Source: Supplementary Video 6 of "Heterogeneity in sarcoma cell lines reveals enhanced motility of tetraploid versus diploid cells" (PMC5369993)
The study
The authors derive diploid and tetraploid clones from sarcoma cell lines that overexpress many mitotic genes, compare their cell cycle, motility and invasiveness, and test inhibitors of mitotic and cytoskeletal proteins on them.

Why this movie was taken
It is the no-drug control (drug dilution buffer only) of a 3D spheroid assay; companion movies show spheroids given reversine or SP600125, inhibitors of mitotic kinases. Cells of a diploid (2n) clone of the MFH152 line, derived from an undifferentiated pleomorphic sarcoma, were grown for about 24 h into a multicellular spheroid (about 1000 cells seeded), then embedded in a collagen matrix with low serum (0.1%) to minimise proliferation. Single panel, one spheroid, greyscale; no fluorescent marker is described and the images look like transmitted light. One frame per hour, with a printed clock (hours:minutes) from 00:00 to 24:00. Scale bar 50 µm. The match to Video 6 rests on the frame label, which names no drug, and on the file order.

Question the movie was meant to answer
How do the spheroid and its cells behave in the collagen matrix over a day without drug?

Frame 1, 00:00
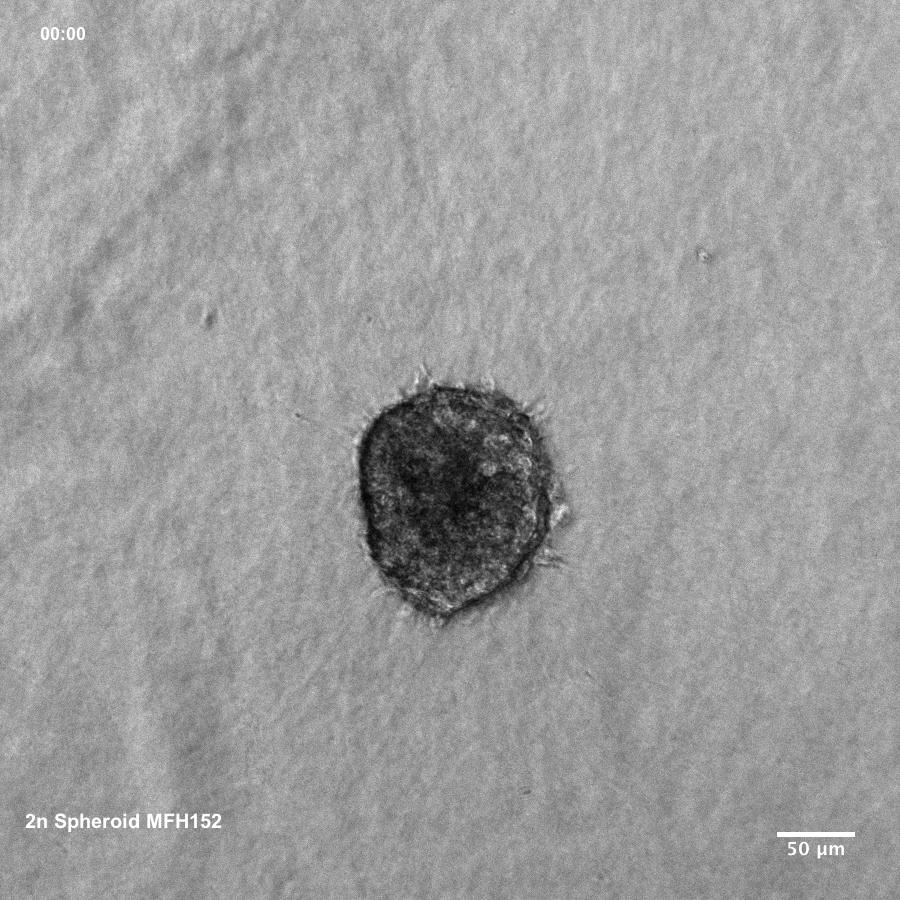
The sarcoma cells have packed into a compact ball held together by cell–cell adhesion, and its outermost cells have already begun to engage the surrounding collagen. The spheroid is roughly 120 by 145 µm, dark because many cell layers scatter light, and its smooth, sharp margin suggests that the surface cells are pulled flat under cortical tension. Short spikes, mostly 10–20 µm long, project from much of this margin. They are probably actin-rich protrusions gripping collagen fibres, so the clock's zero is not the instant of first contact.

In other mesenchymal tumours, such protrusions bind collagen through integrins, actomyosin pulls on the fibres, and cells then crawl out, guided by aligned fibres and sometimes helped by matrix-degrading proteases. Leaving the spheroid requires this traction to overcome cohesion between neighbours. Faint streaks running outward from the lower margin may be collagen already under tension, though the gel's background texture makes this uncertain.

With serum kept low to limit division, spread over the coming day should mainly report motility, and this undrugged diploid clone sets the baseline for the kinase inhibitors. For now no cell body has clearly detached into the gel: the spheroid is intact, at the probing stage before invasion.

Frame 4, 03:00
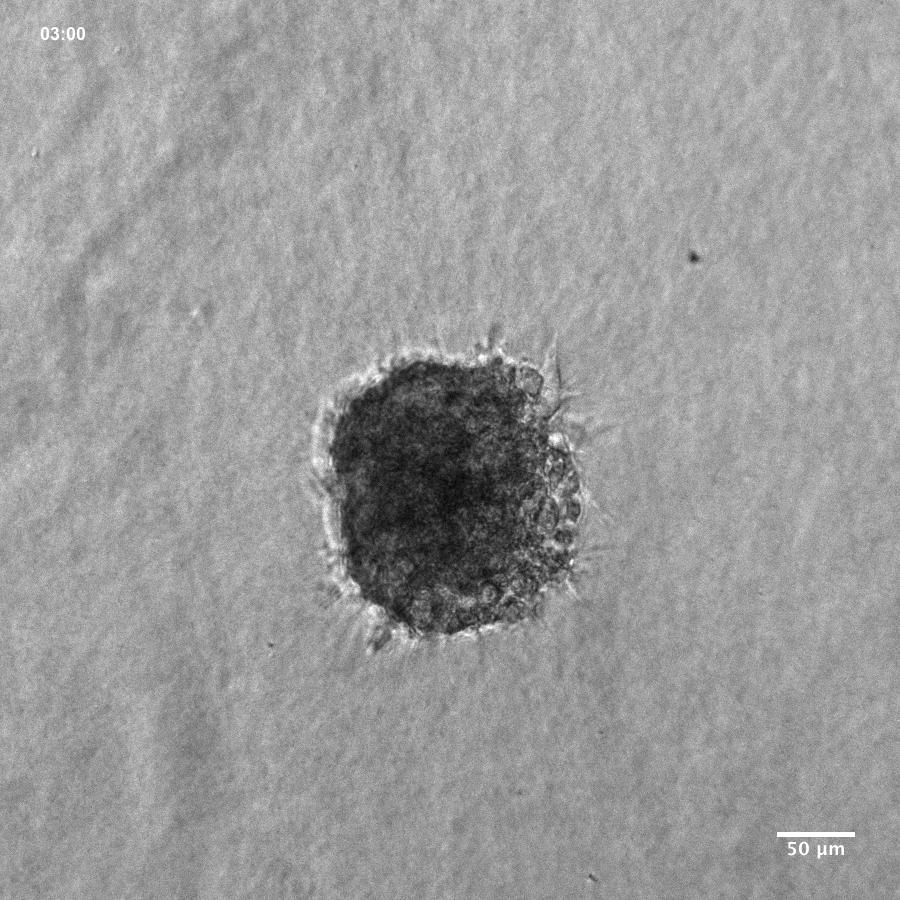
The surface cells are loosening their tight packing and beginning to draw in the collagen. Loosening is clearest along the right flank and later the lower edge, where the smooth margin has become cobbled, with individual rounded cell outlines visible, and spikes reach roughly 25–40 µm into the gel near the upper right shoulder. A small dark body now also projects at the lower left.

The surrounding gel, still at first, moved about 1 µm toward the spheroid on average between 02:00 and 03:00. Integrin-based adhesion and actomyosin traction are probably starting to outcompete cell–cell cohesion, though a gel still settling after embedding could contribute, and a thinner layer at this edge would also make single cells easier to see.

The spheroid now spans about 165 by 180 µm. Much of that gain appeared in the first hour along with a focus shift, so only the slower later widening is reliable; the sharp rim I attributed to cortical tension may also have been partly focal. Three hours in low serum is too short for division to explain much, so spreading, flattening or loosening is likelier. No cell has clearly separated: the mass remains cohesive.

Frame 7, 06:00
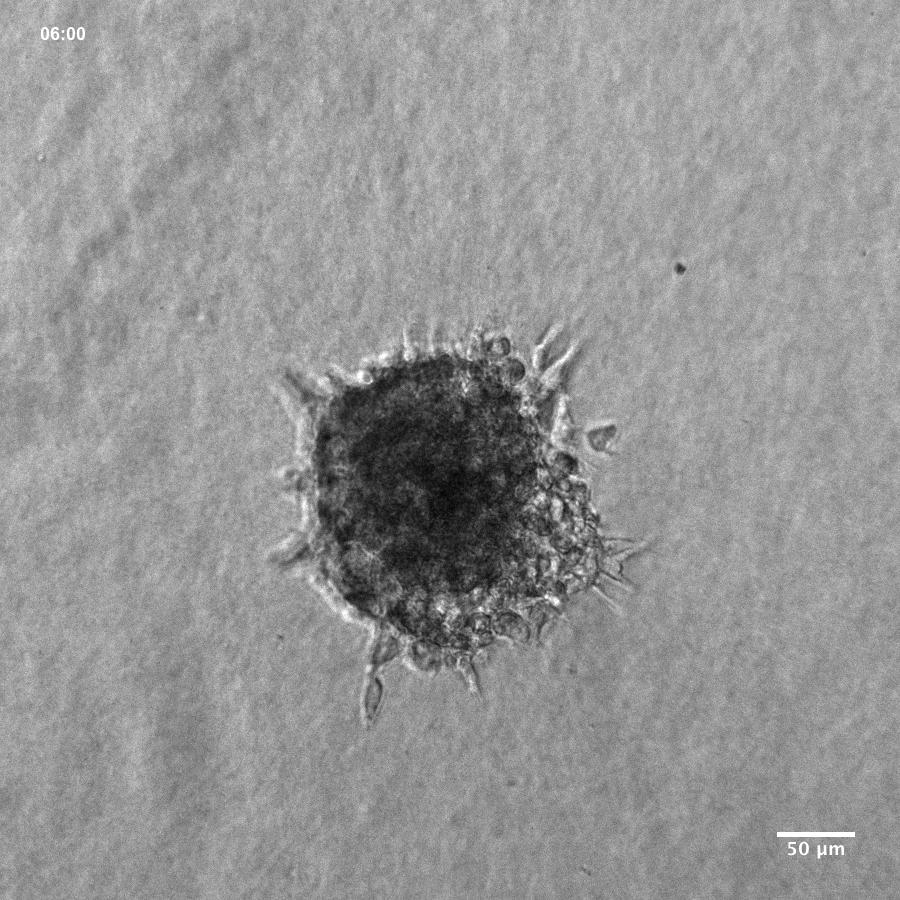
The sarcoma cells have moved from probing to invasion, and they are visibly hauling the collagen toward themselves. Specks embedded in the gel on several sides of the spheroid have each shifted roughly 5–11 µm inward while the cells spread outward. Such convergence is hard to explain by drift, and so supports the traction inferred earlier, probably integrin-coupled actomyosin contraction.

At the lower left, a thick protrusion led and a cell body then entered it. Its tip advanced steadily, about 16 µm/h, and a spindle-shaped cell now sits beyond the margin with a second body behind it, suggesting leader–follower migration along a shared track. Whether proteases helped open that track cannot be seen.

On the upper right flank, a rounded cell emerged by 04:00, elongated, then became angular. It now appears separated by a narrow gap, though an out-of-focus tether could remain. Elsewhere spikes have thickened into arms, including on the left, and cobbling has spread along the lower right edge, while the core stays dense and cohesive.

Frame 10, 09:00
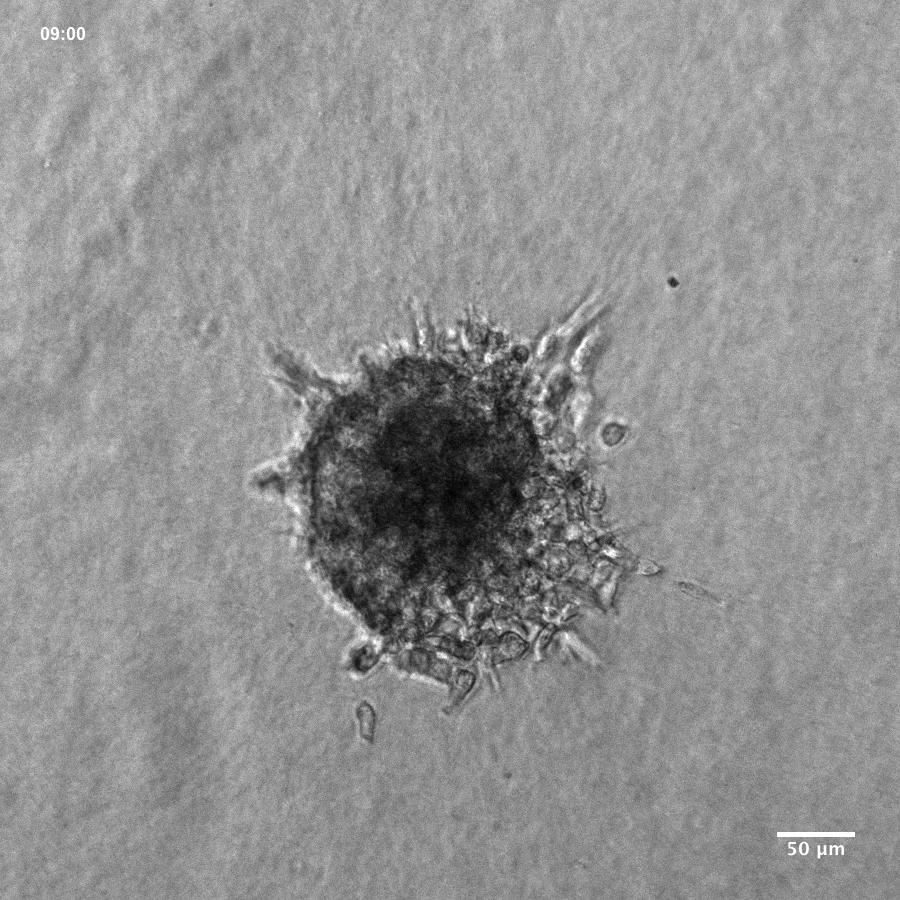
The sarcoma cells are now invading in two ways, as isolated cells and as multicellular arms, while the spheroid keeps tightening the gel: specks around it have moved a further 5–10 µm or so inward. At the upper right, thickened arms contain cell bodies and point along faint streaks in the matrix, probably collagen aligned by this pull and serving as tracks.

Detachment does not guarantee speed. The lower-left leader separated by 07:00, then slowed to about 3–6 µm/h, while its presumed follower stayed at the margin and rounded up, weakening my leader–follower reading. The upper-right single cell elongated, then rounded, moving under 10 µm; it probably lacks stable polarity or grip.

At the lower right, short spikes gave way to one long process whose tip advanced roughly 25 µm in the last hour. A thin spindle now lies beyond a small body there, though a fine connection may persist. The loosened, cobbled zone widened on that side, while the left flank remains more cohesive.

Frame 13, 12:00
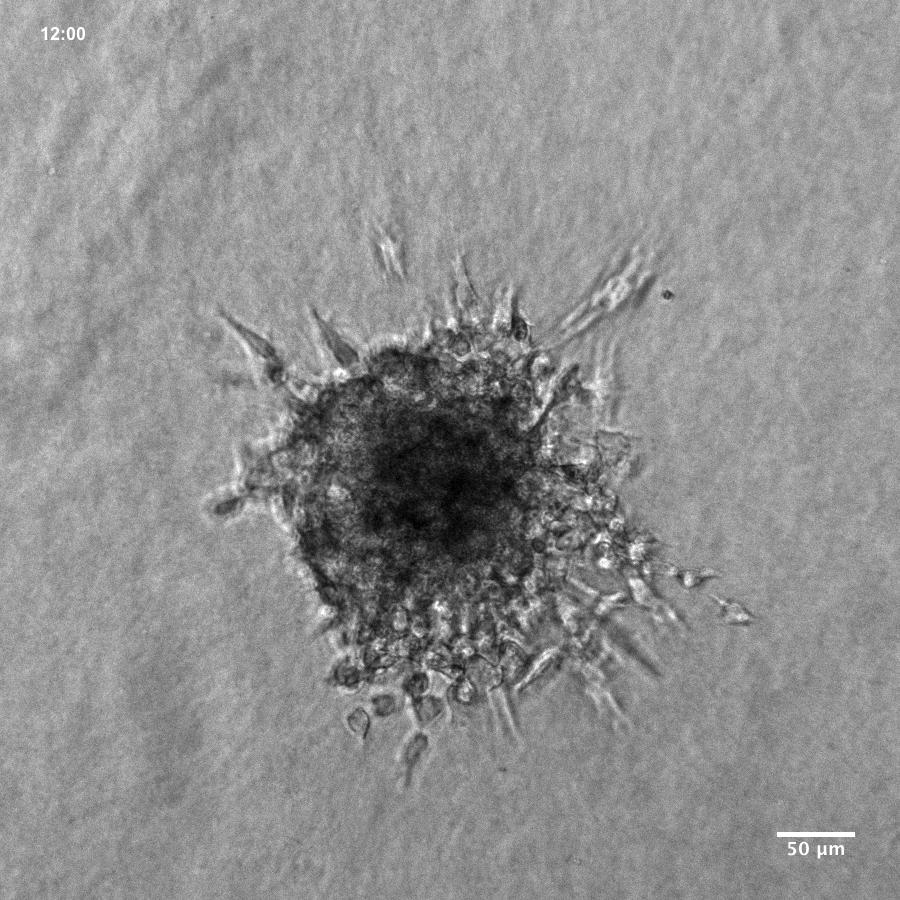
The sarcoma cells are now invading from most of the spheroid's perimeter, and the left flank, until now the cohesive side, has joined in. Tapered, spindle-shaped cells point outward there and at the upper left, and the left edge is cobbled; only the lower-left margin still looks smooth.

At the top, a spike became a cell that separated by about 11:00, averaging roughly 14 µm/h. The upper-right arm's tip advanced about 45 µm, carrying elongated cells along the streaked collagen, still trailing processes toward the spheroid. Gel specks moved another 5–8 µm inward, so traction persists.

Motility remains intermittent. The lower-right spindle advanced until 11:00, then shortened and fell back some 15 µm while the cell behind elongated toward it, perhaps through lost front adhesion or recoil of the gel. The lower-left leader stayed stalled as a neighbour detached, rounded, then elongated and overtook it. The upper-right single cell's outline has merged with an angular, spread margin, so it may have been re-engulfed.

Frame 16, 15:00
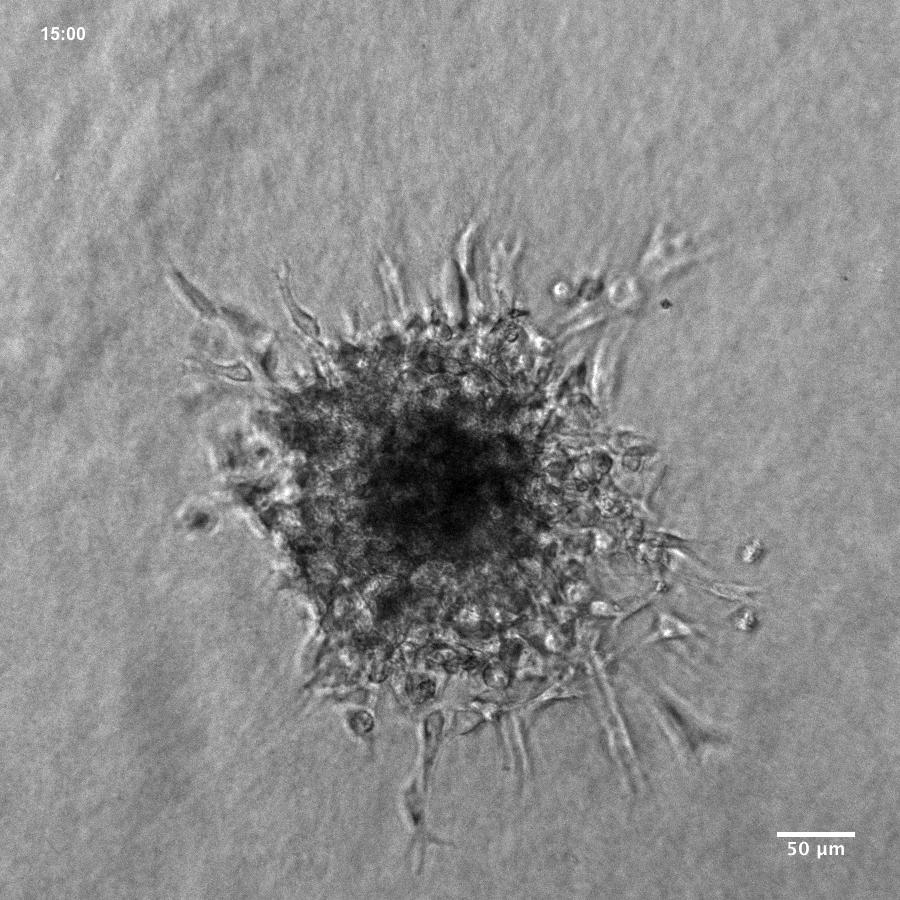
The sarcoma cells keep invading on nearly all sides, but the limit now seems to be keeping a polarised shape rather than breaking free. Elongated cells make the progress: the lower spindle's tip advanced about 18 µm/h and now ends in a branched front, with a second cell body in line behind it, while the upper-left spindle managed roughly 15 µm/h. At the lower right another elongated cell is leaving the margin, also with a forked front.

Rounded cells mostly stall. At the lower right, the rear cell jumped outward by 13:00, then rounded. The one ahead rounded, re-elongated, then rounded again almost in place, so its first rounding was not death. Their present granular surfaces could mean lost adhesion, blebbing, mitosis or early death. Between 14:00 and 15:00 the upper-right arm broke up, leaving one rounded body behind a still elongated front. Two more rounded bodies lie beside it; at least one was already leaving the nearby margin at 14:00, so they need not have come from the arm.

The top cell fell back and its rear now meets the widening margin, so its separation was temporary or only apparent. Even the lower-left edge has grown a fringe of spikes, and more cell outlines are resolved around the dense core, consistent with continued loosening.

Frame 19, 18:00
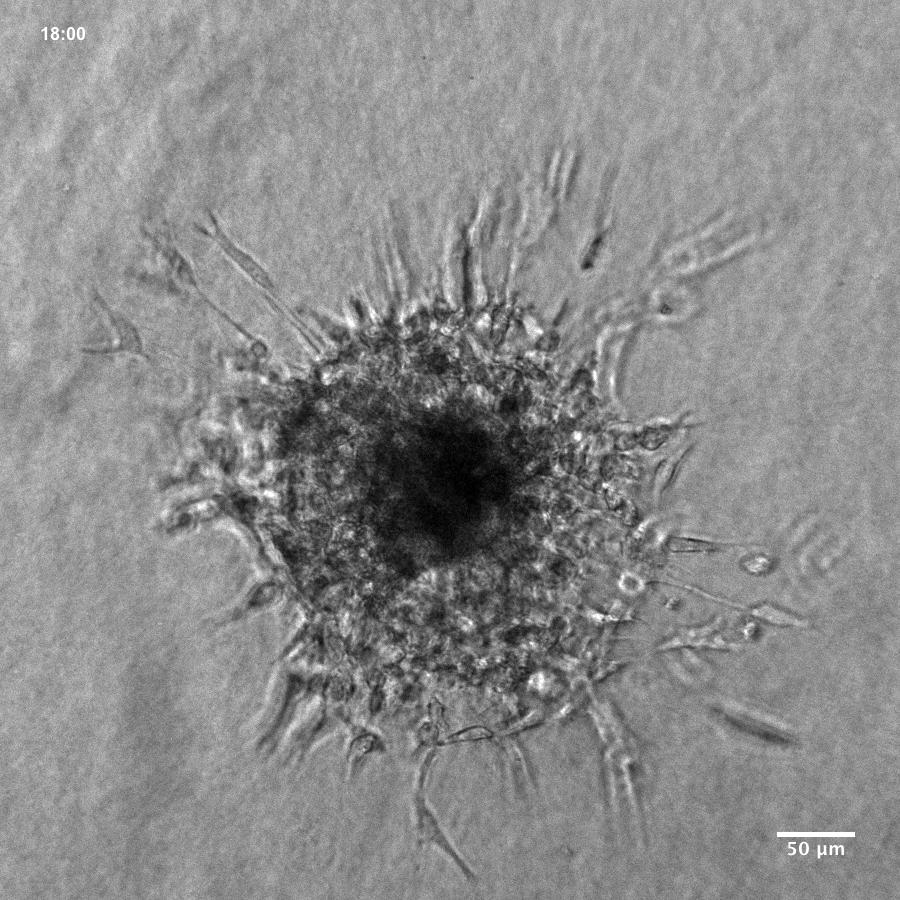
The sarcoma cells are dispersing faster where they hold a long axis, and rounding now looks more like a pause than an exit from invasion. Near the upper-right arm, two rounded bodies appear to have re-elongated by 16:00–18:00 and moved outward, though crowding and focus make their identities uncertain. This weakens my claim that rounded cells mostly stall. At the right, one granular cell has become smooth and oval, arguing against death, while its neighbour stays round and nearly still.

At the upper left, a small cell broke free by 16:00 and travelled about 70 µm in all, with a forked front for much of the way. Its neighbour's tip advanced about 60 µm, trailing a long process toward the spheroid, probably a rear slow to release its adhesions.

At the lower right, the spindle with the forked front cleared the margin by 16:00, covered roughly 45 µm by 17:00, then paused. The lower spindle resolved its own branched front into one process by 16:00 yet stalled, and the body behind did not follow, so branching alone does not set speed. The lower-left margin, last to join, now sends out thick arms. Gel specks above and to the upper left moved another 8–10 µm inward, so traction continues.

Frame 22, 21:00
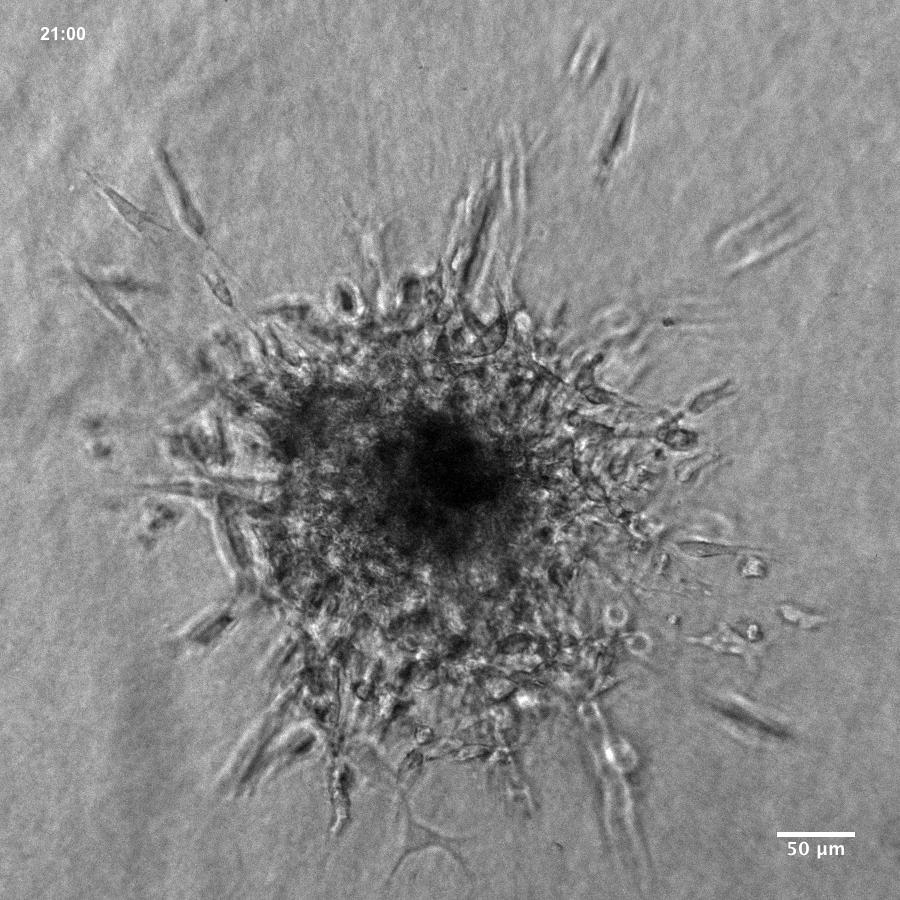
The sarcoma cells are now splitting into fast, persistent movers and cells that stay put. Two spindles beyond the top margin travelled roughly 55–80 µm in three hours, averaging about 20–26 µm/h, and are well clear of the spheroid; they are probably the bodies that were rounded at 15:00, so rounding did not end their invasion. The front of the upper-right arm advanced about 40 µm and separated.

At the upper left, both spindle tips advanced about 55–60 µm. A small body at the base of a trailing process elongated and moved outward, so that process may have included a follower cell, not just a slow-releasing rear; sharing a track would spare it opening a new path.

Shape alone does not predict movement: the lower-right spindle barely moved despite its long axis. The lower spindle re-branched by 19:00 and held its place, perhaps because competing fronts pull in different directions, although the upper-left cell had advanced while forked. The right-hand oval cell is granular again, weakening my argument against death. At the left, a rounded cell appears as two adjacent dark bodies by 20:00, which could be a division, fragmentation or overlap. At the lower left, a cell left the margin and a cell-filled strand lengthened, so recruitment continues. The distant gel, however, moved only about 2.5 µm inward, against 4.4 µm in the previous three hours, so collective pull is easing.

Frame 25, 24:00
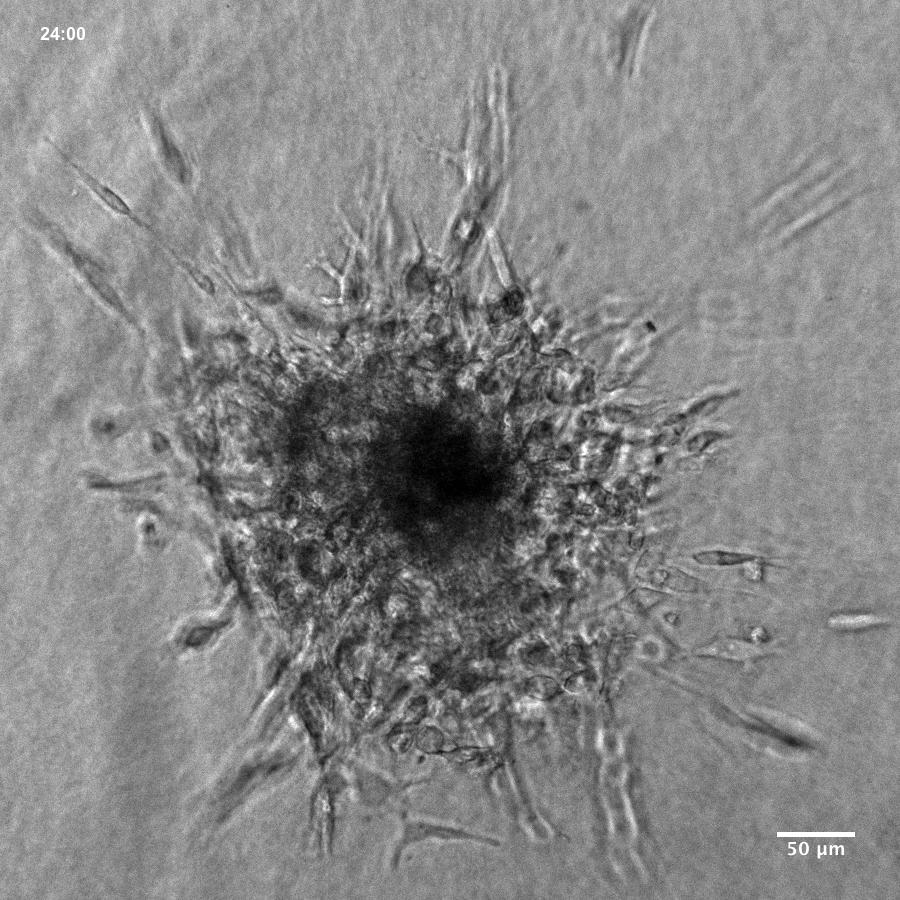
After a day without drug, the sarcoma cells are still invading, now in bursts. One top spindle ran nearly 50 µm by 22:00, then almost stopped; the other left view. My split into persistent movers and stationary cells was therefore too firm. At the far right, an angular cell became a spindle and moved about 37 µm, while a granular body nearer the spheroid stayed put, its viability unresolved.

Turning takes remodelling: the lower branched cell now lies nearly parallel to the margin, so one front probably won the tug-of-war. At the upper left, the presumed follower barely moved; it lay behind the second spindle at 21:00–22:00 and is back in line with the first, so alignment alone cannot establish a shared track.

The top arm advanced about 40 µm. A speck at the upper right moved about 10 µm inward, but cells lie close to it; the distant gel converged only about 2.4 µm in three hours, well under half its rate at 03:00–06:00. Traction persists but collective contraction has weakened, as it also did over days in fibrosarcoma spheroids (PMC4791242).

The loosened mass is roughly 300 µm across around a dense core. At the lower margin a cell rounded at 22:00–23:00, and two round outlines lie there now, a possible but unproven division. Motility and spreading still probably explain most of the expansion.

